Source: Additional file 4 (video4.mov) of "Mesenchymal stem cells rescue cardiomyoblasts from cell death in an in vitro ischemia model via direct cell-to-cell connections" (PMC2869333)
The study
The authors subject rat H9c2 cardiomyoblasts to oxygen glucose deprivation (OGD: glucose-free medium, 0.5% oxygen, 150 min) as an in vitro model of ischemia, add healthy mouse bone marrow mesenchymal stem cells (MSCs) afterwards, and study cell viability and interactions between the two cell types.

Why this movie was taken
It follows a mixed culture after OGD, to look at contacts between cells and with cell debris. H9c2 cells carry the membrane dye Vybrant DiO (green) and MSCs the membrane dye Vybrant DiD (red); overlap can look yellow. The grey background is a transmitted-light image. Single panel, confocal time lapse. The printed clock runs from 0.00 to 14.32 h over 31 frames, on average roughly half an hour apart; whether the digits after the point are minutes or decimals is not stated, nor is the delay between OGD and 0.00 h. Scale bar 50 µm.

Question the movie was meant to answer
How do the labelled cells behave towards each other and towards cell debris over time, and does either dye appear in cells of the other label?

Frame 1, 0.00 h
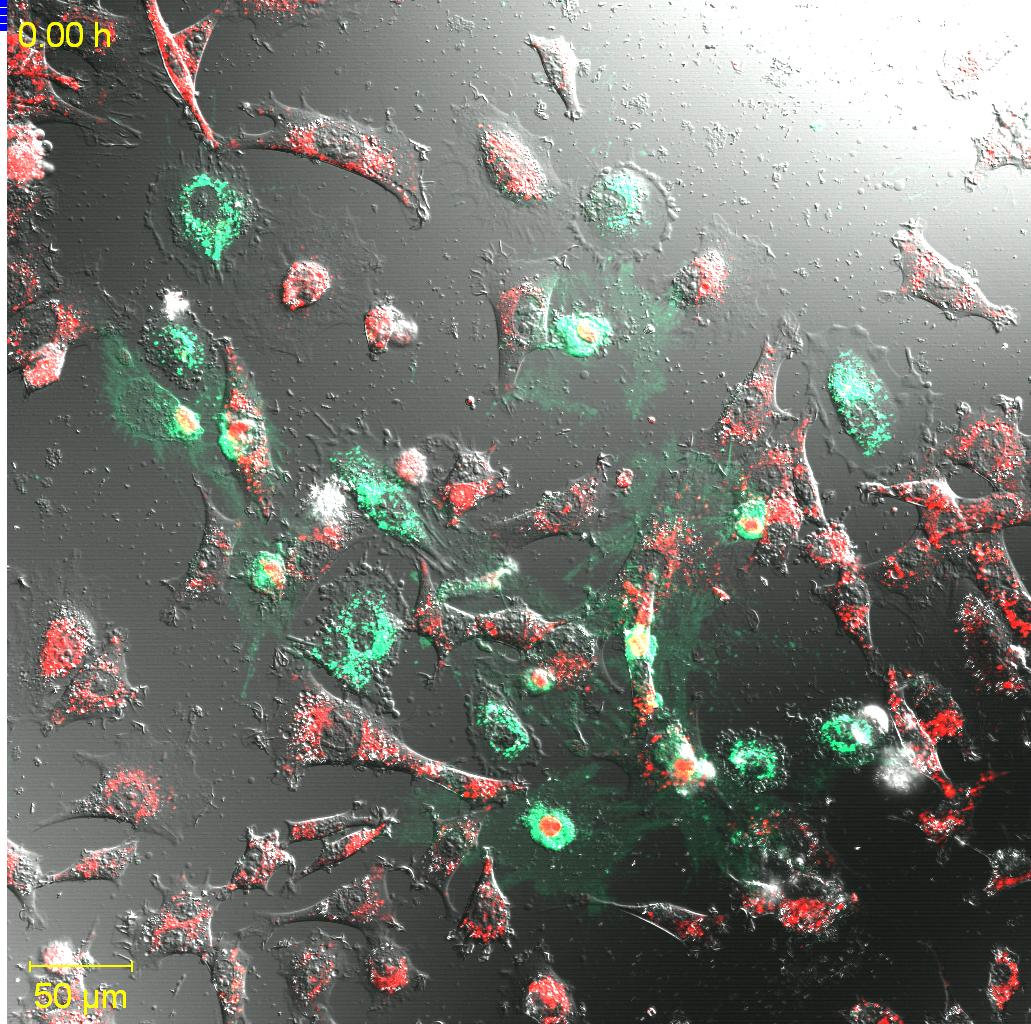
This is a mixed culture of rat H9c2 cardiomyoblasts, injured by oxygen and glucose deprivation, and healthy mouse MSCs added afterwards. Without oxygen and glucose, ATP falls, ion pumps fail and membranes can rupture; cells that keep their membranes intact may recover. Migrating MSCs could touch survivors, exchange membrane with them, or engulf remains. Because DiO and DiD label lipid membranes, they can report these contacts, but dye in a cell of the other label could come from nanotubes, fusion, vesicles or eaten debris.

At the start, the H9c2 population appears to be split. Several cells remain spread, with granular DiO around a dark nucleus and a broad thin margin, so they are probably alive. Others look like dead remnants: faint DiO sheets left on the substrate around small, compact, bright bodies. The more numerous MSCs are attached, many of them spindle-shaped or polarized with processes, and carry DiD in puncta, as expected once labelled membrane is internalized. Some already lie against or over H9c2 remnants.

Many compact DiO bodies have a core with red-channel signal. Its nucleus-like position suggests a dying cell's condensed nucleus taking up dye or fluorescing nonspecifically, though MSC material cannot be excluded. Overlap here therefore does not establish transfer.

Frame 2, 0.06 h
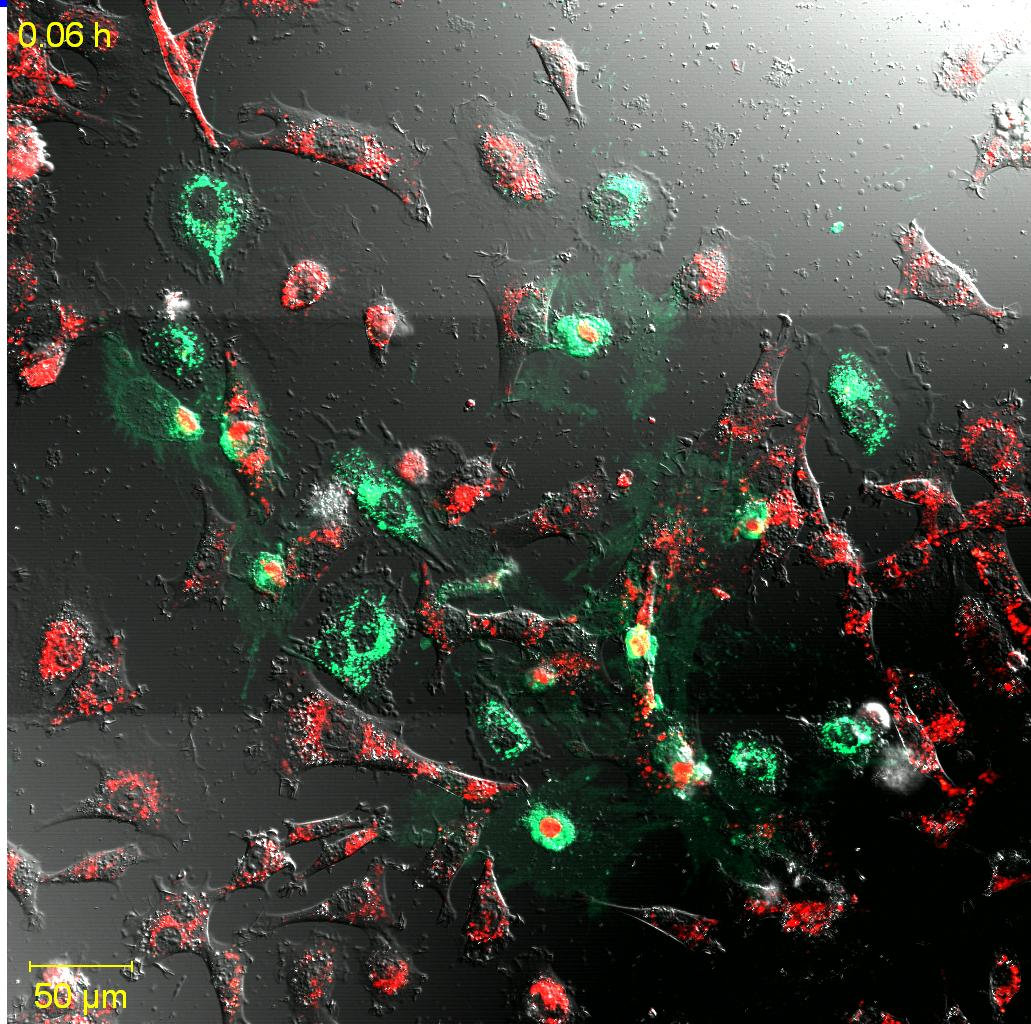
Over these few minutes (6 if the digits are minutes, under 4 if decimals), the culture hardly reorganizes. The spread H9c2 cells keep their broad margins and perinuclear DiO granules, so none visibly collapses. The compact DiO bodies and faint DiO sheets stay anchored, as expected of attached remains, though this is too short to prove them dead.

The MSCs change only at their edges. One that was rounded, with a bulge at its side, is now narrower with a short pointed process, and a few others slightly reshape their tips. This probably reflects actin-driven probing, which can alter protrusions within minutes, whereas moving a whole cell length usually takes longer. A small DiO-bearing particle now lies in the cell-free area, probably drifting debris, which MSCs could later meet.

No new dye exchange is evident: DiO and DiD look stronger mainly because the transmitted-light background is darker, and the overlaps were already present.

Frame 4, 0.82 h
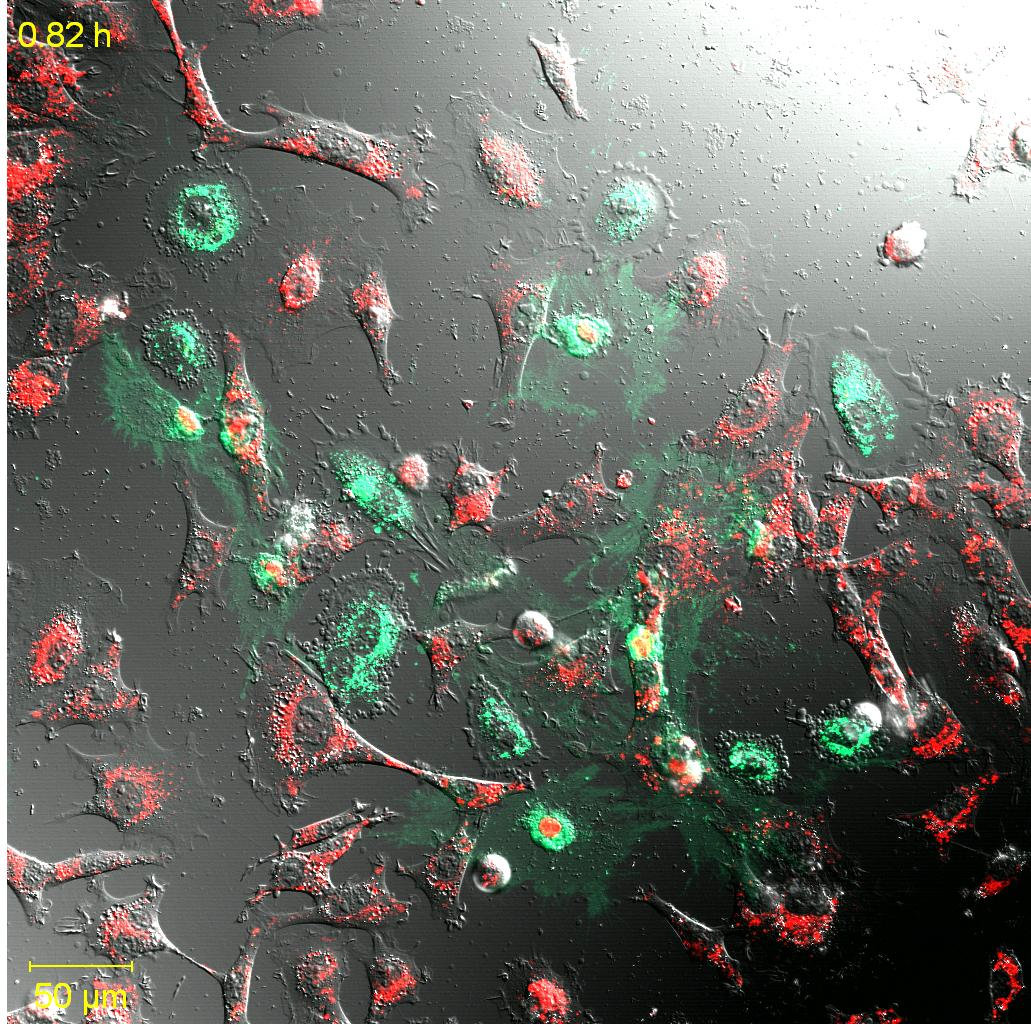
Over about 46 minutes, the MSCs crawl and reshape, and three of them round up. (A reading of 0.82 h means the clock uses decimals, so the previous interval was under 4 minutes.) A spindle-shaped MSC near the lowest H9c2 remnant had already shortened by 0.32 h and is now a smooth sphere. An elongated one in the middle of the culture rounded after that, as did one in the sparse area. They are probably entering mitosis, when cells dismantle most adhesions and actomyosin tension and osmotic pressure make them spherical. Detachment or early death could look similar, and none has divided yet.

In the crowded MSC group, one compact DiO body has lost its round outline and is flattened against a neighbouring MSC, which is probably pushing or pulling it. This could precede engulfment, but uptake is not shown. Meanwhile, the spread H9c2 cells keep their broad margins and DiO granules around the nucleus, supporting their survival, and none visibly acquires DiD.

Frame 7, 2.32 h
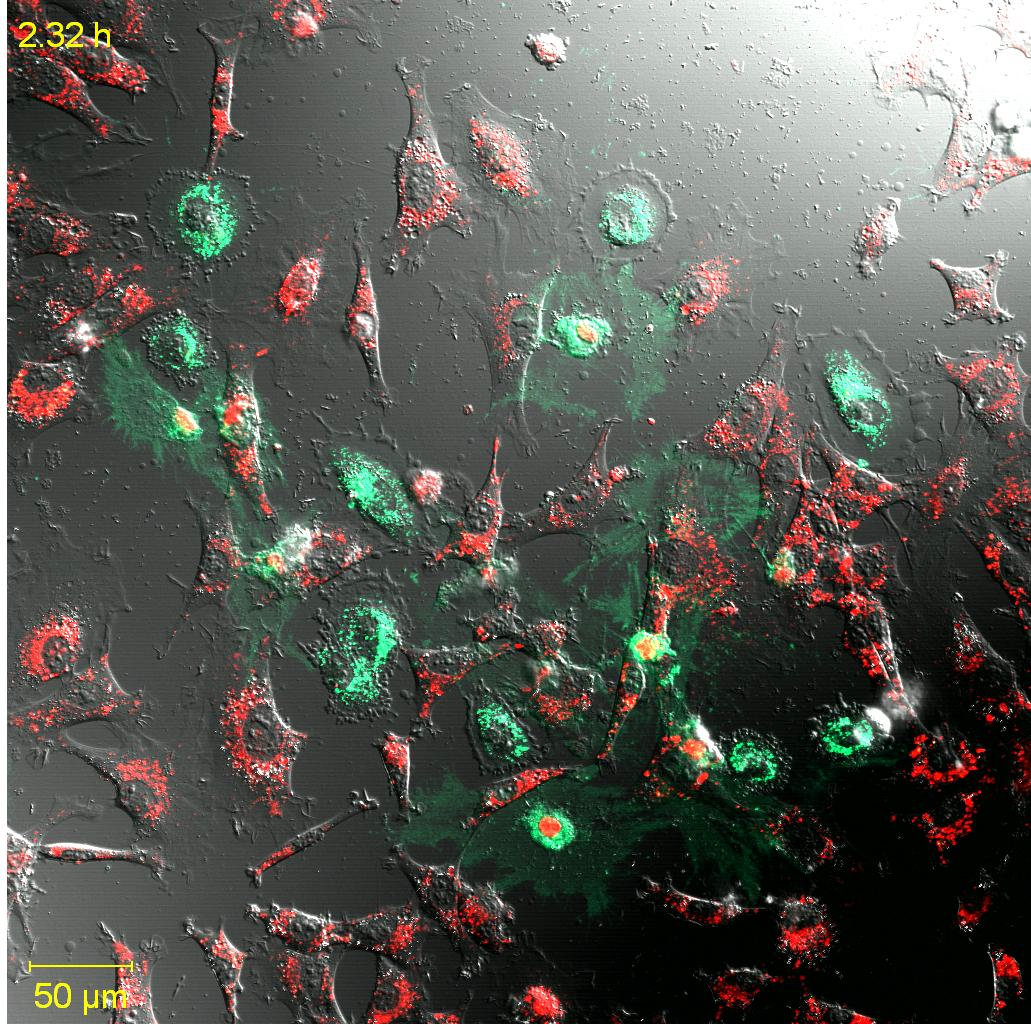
The rounded MSCs were indeed in mitosis, so the healthy cells are proliferating among the injured ones. The one in the middle of the culture was already a pair of round daughters by 1.32 h and is now spread again. The one in the sparse area split by 1.82 h, and its daughters have flattened and moved apart. The third, near the lowest H9c2 remnant, was two-lobed at 1.82 h, but I cannot identify its daughters among the neighbouring MSCs. Another MSC, at the top, has rounded since 1.32 h.

Other MSCs are pulling on remains. In the crowded group, the flattened DiO body has shifted by roughly 15–20 µm with the MSCs, so it is probably stuck to one or being taken up. An MSC process now reaches a folded DiO fragment in the centre, which has crumpled beneath it, probably through actomyosin traction. Engulfment remains unproven. The spread H9c2 cells stay in place, intact and without evident DiD.

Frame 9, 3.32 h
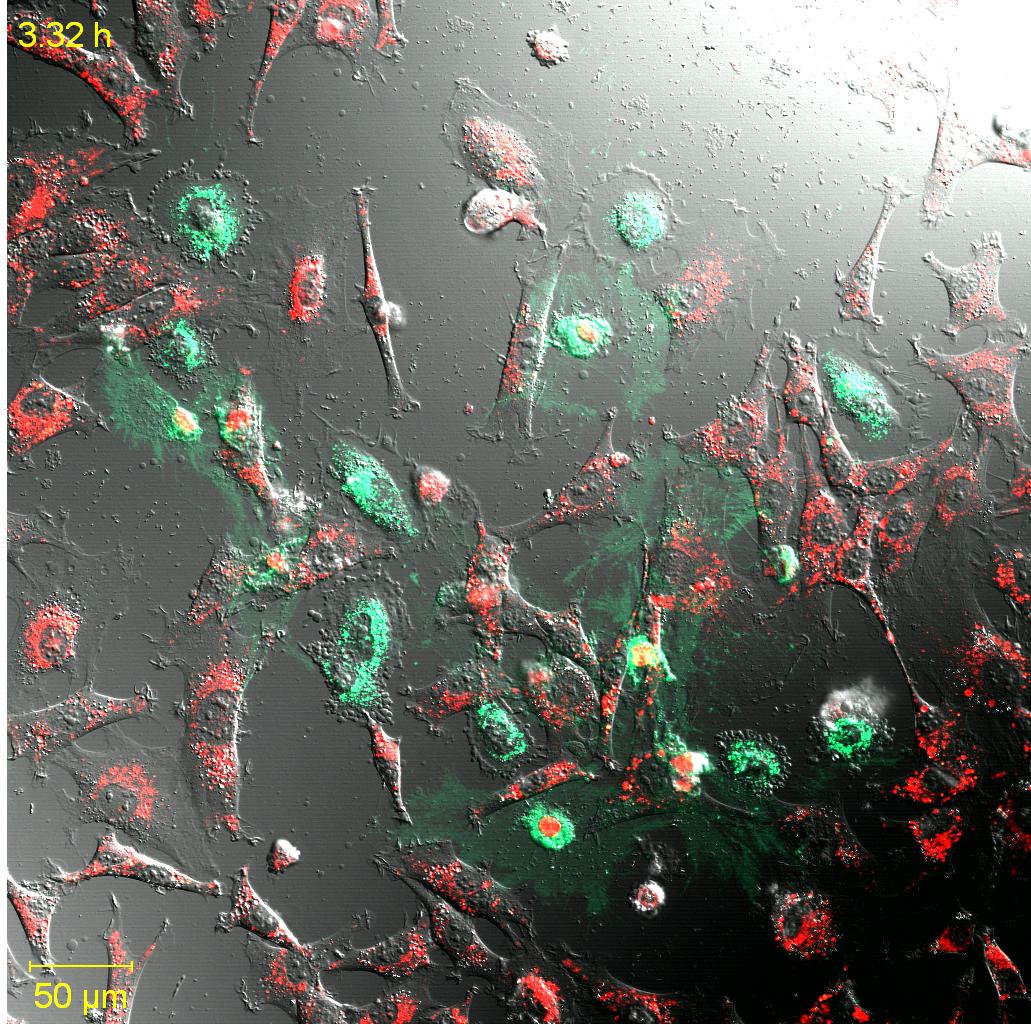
The MSCs keep pulling on the remains and on each other, but intact H9c2 cells still show no evident DiD. In the crowded group, the once-flattened DiO body is compact again at the edge of the cluster, while MSCs rearrange around it. This weakens the earlier suggestion of uptake; its fainter red-channel core may have turned out of focus or been partly overlying MSC material. In the centre, less of the crumpled DiO fragment is visible beside the reshaped MSC, which fits compaction, covering or partial uptake.

As one MSC's bulk shifts back into the cluster, it stays linked to cells below by a thin strand about 70 µm long carrying DiD puncta. The strand formed by drawing out an existing process, so it is probably a stretched adhesion or tail rather than a new nanotube.

Below the lowest remnant, a spindle-shaped MSC contracted by 2.82 h and is now round; an upper one rounded later, keeping a short tail. Both may be entering mitosis, but detachment or death remains possible.

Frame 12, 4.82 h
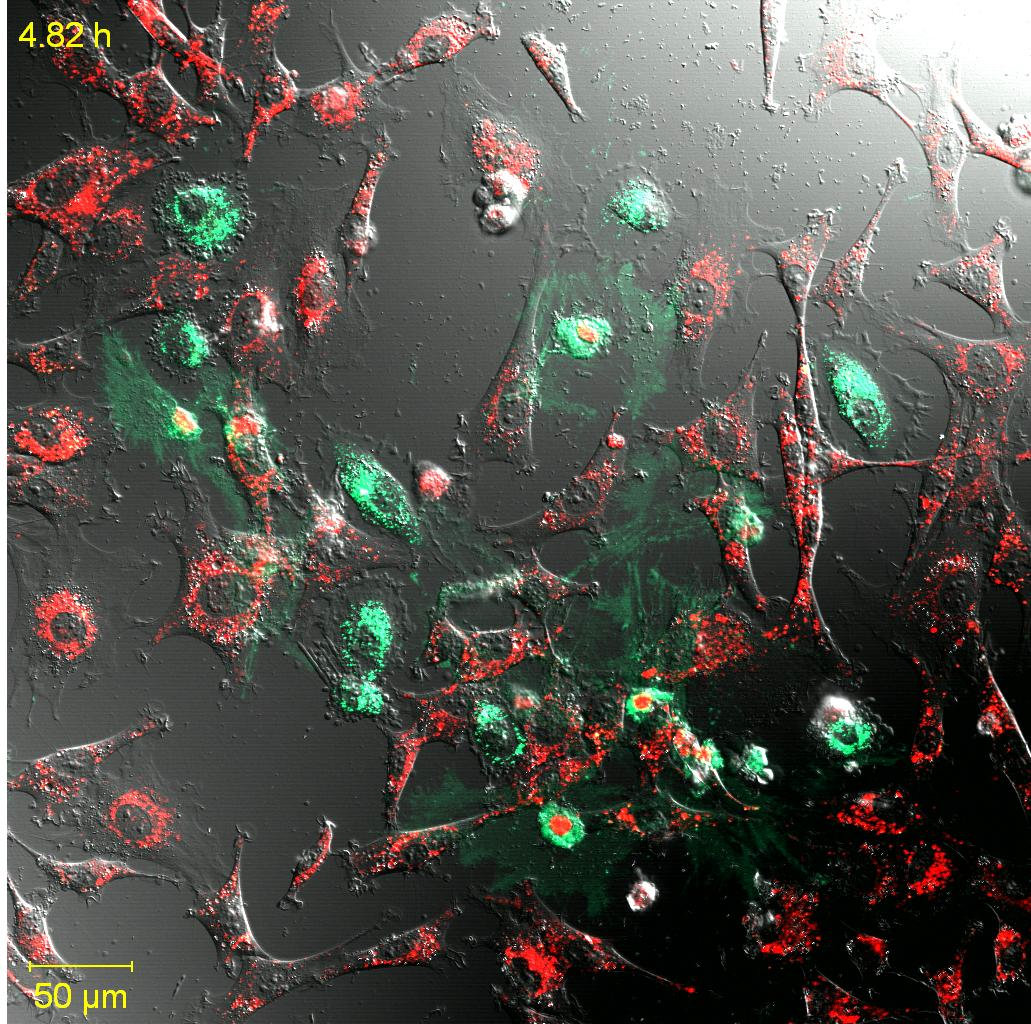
A DiO-labelled H9c2 cell collapses, probably from delayed injury after OGD. The cell, beside the lowest remnants, still has its granular DiO and beaded margin at 4.32 h but is a small, lobed body half an hour later. Apoptosis is likely, though detachment could look similar. Another H9c2 cell constricts its DiO into two masses. The lower mass already curved around its own cleared, nucleus-like oval by 1.32 h, so a binucleate cell, or two adjoining cells pulling apart, is at least as likely as fragmentation.

MSCs drag remains more strongly. The compact DiO body at the cluster edge moves about 30 µm with an MSC and spreads against it, showing attachment rather than uptake. Lower down, DiO material is drawn out along an MSC by 4.32 h, then two remnant cores come closer together, as expected when the MSC contracts. Resulting overlap is still mostly superposition.

The long MSC strand had broken or detached by 3.82 h, supporting a stretched tail. The upper round MSC divided by 4.32 h, but its products remain round and blebbed. The one below the lowest remnant stays round and undivided, longer than an ordinary mitosis, so arrest, detachment or dying are all possible.

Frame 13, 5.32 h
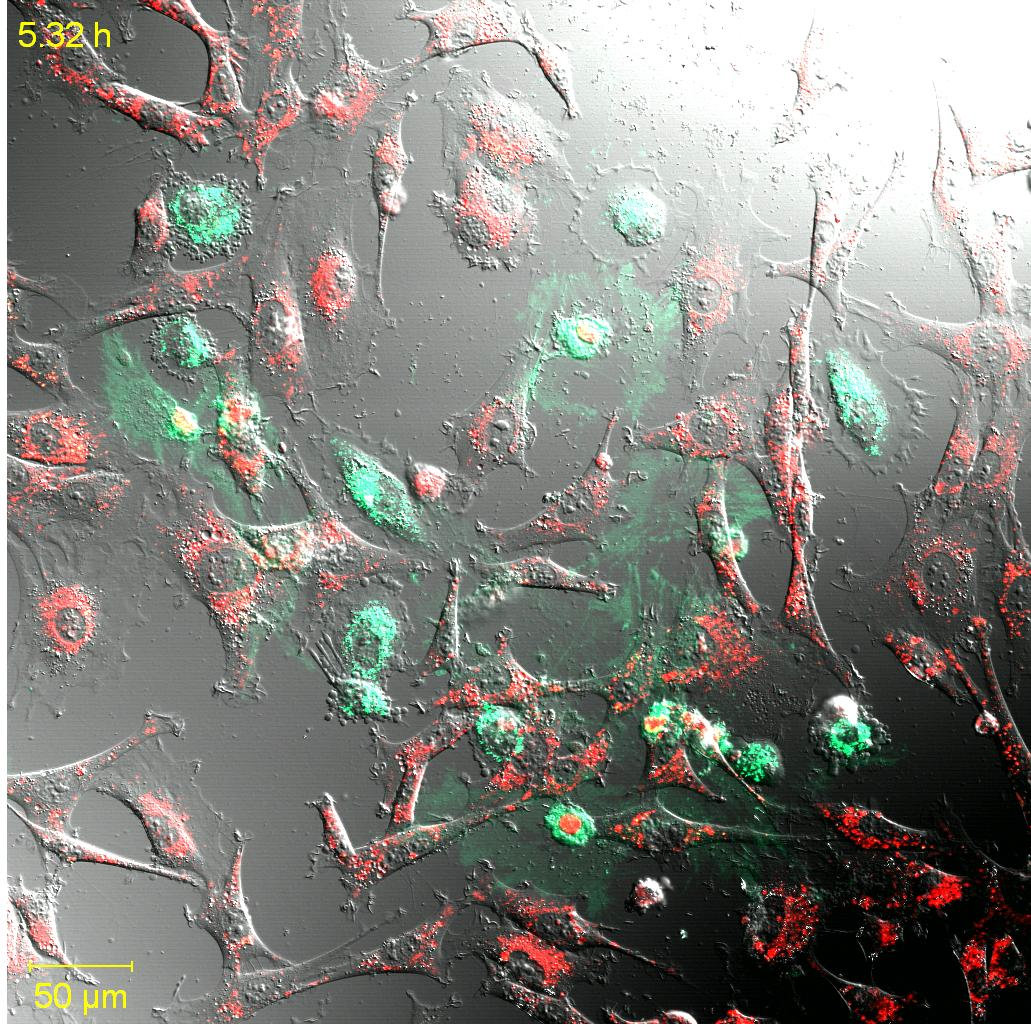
MSCs carry debris onto a living H9c2 cell. Near the lower centre, a compact DiO remnant with a red-channel core, present since the start, has been moved about 14 µm by the MSCs crowding it, and its core now lies over a spread H9c2 cell. That cell keeps its granular DiO and margin, so the red-channel signal inside its outline is delivered debris rather than evidence of dye passage. The other spread H9c2 cells show no clear DiD.

The H9c2 cell that collapsed by 4.82 h has swollen instead of shrinking further, into a smoother ball roughly 20 µm across, filled with DiO granules. This fits an apoptotic cell losing control of its volume (secondary necrosis), though rounding with partial recovery remains possible. In the H9c2 cell with two masses, the DiO neck thins further.

Near the upper-central remnant, an MSC has drawn the edge of a DiO sheet into a narrow band leading to its own process, as expected when adhesions transmit actomyosin pull. The upper blebbed MSC product has flattened with a broad, ruffled margin, so its blebbing was probably post-mitotic respreading. The round MSC below the lowest remnant stays small and ragged.

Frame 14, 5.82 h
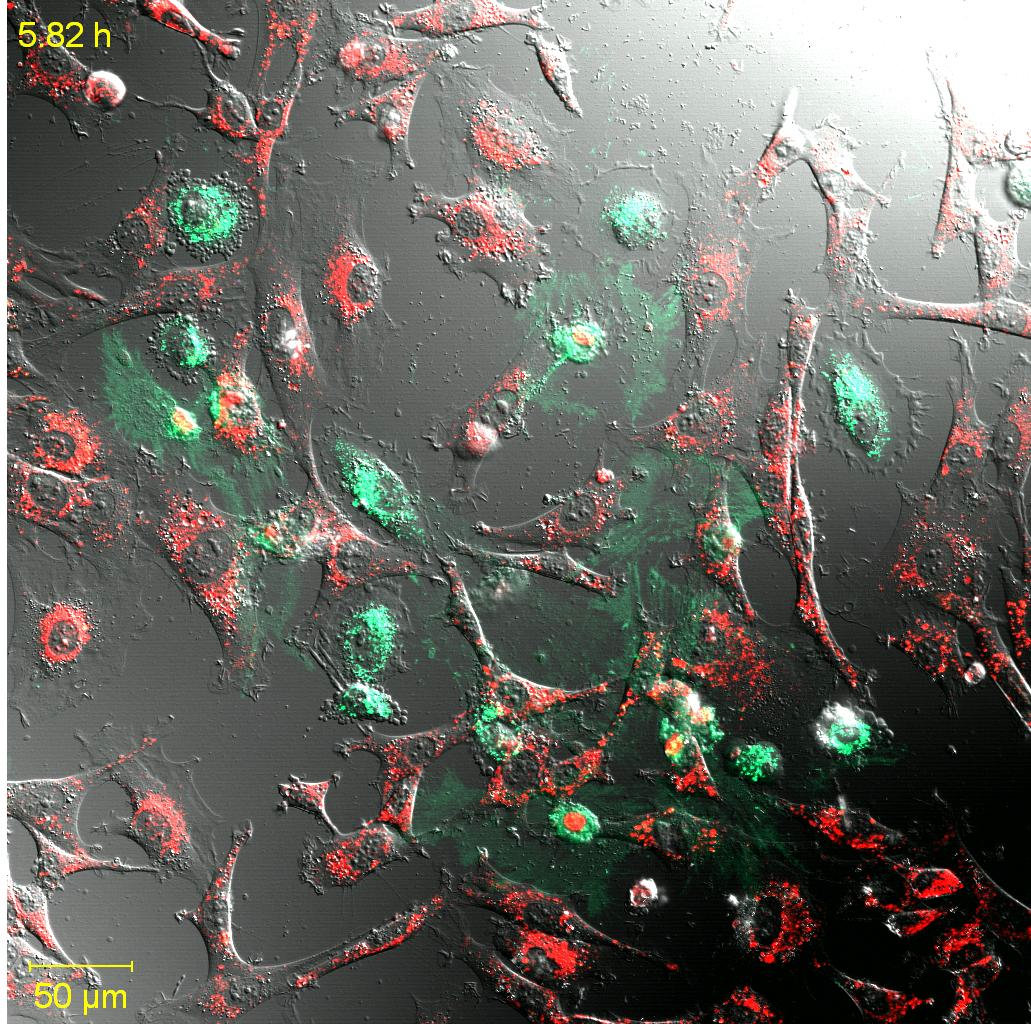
MSCs are now gathering remains into clumps rather than only stretching them. Beside the lowest remnants, the two DiO cores that had come closer now share one compact mass. A DiD-bearing MSC process arches over the mass, and the thin tail that ran away from it is gone. Contraction of attached MSCs probably packed the material together.

Higher up, the MSC with DiO material at its side has widened, and that material now lies within its outline. This strengthens the case for engulfment, though the MSC could still lie above or below it. At the upper-central remnant, the stretched DiO edge has narrowed to a strand reaching the MSC, consistent with continued tension.

The collapsed H9c2 cell stays round without further swelling, and its granular DiO persists, so lysis is not evident. The DiO neck between the two masses of the other H9c2 cell is now almost gone. The displaced remnant core still overlies the lower-central H9c2 cell; the other spread cells show no clear DiD.

The respreading upper MSC now shows two nuclei within one outline. Its cytokinesis probably failed or regressed after the 4.32 h division, although tightly joined daughters could look the same. Another MSC, at the upper left, has rounded, perhaps entering mitosis.

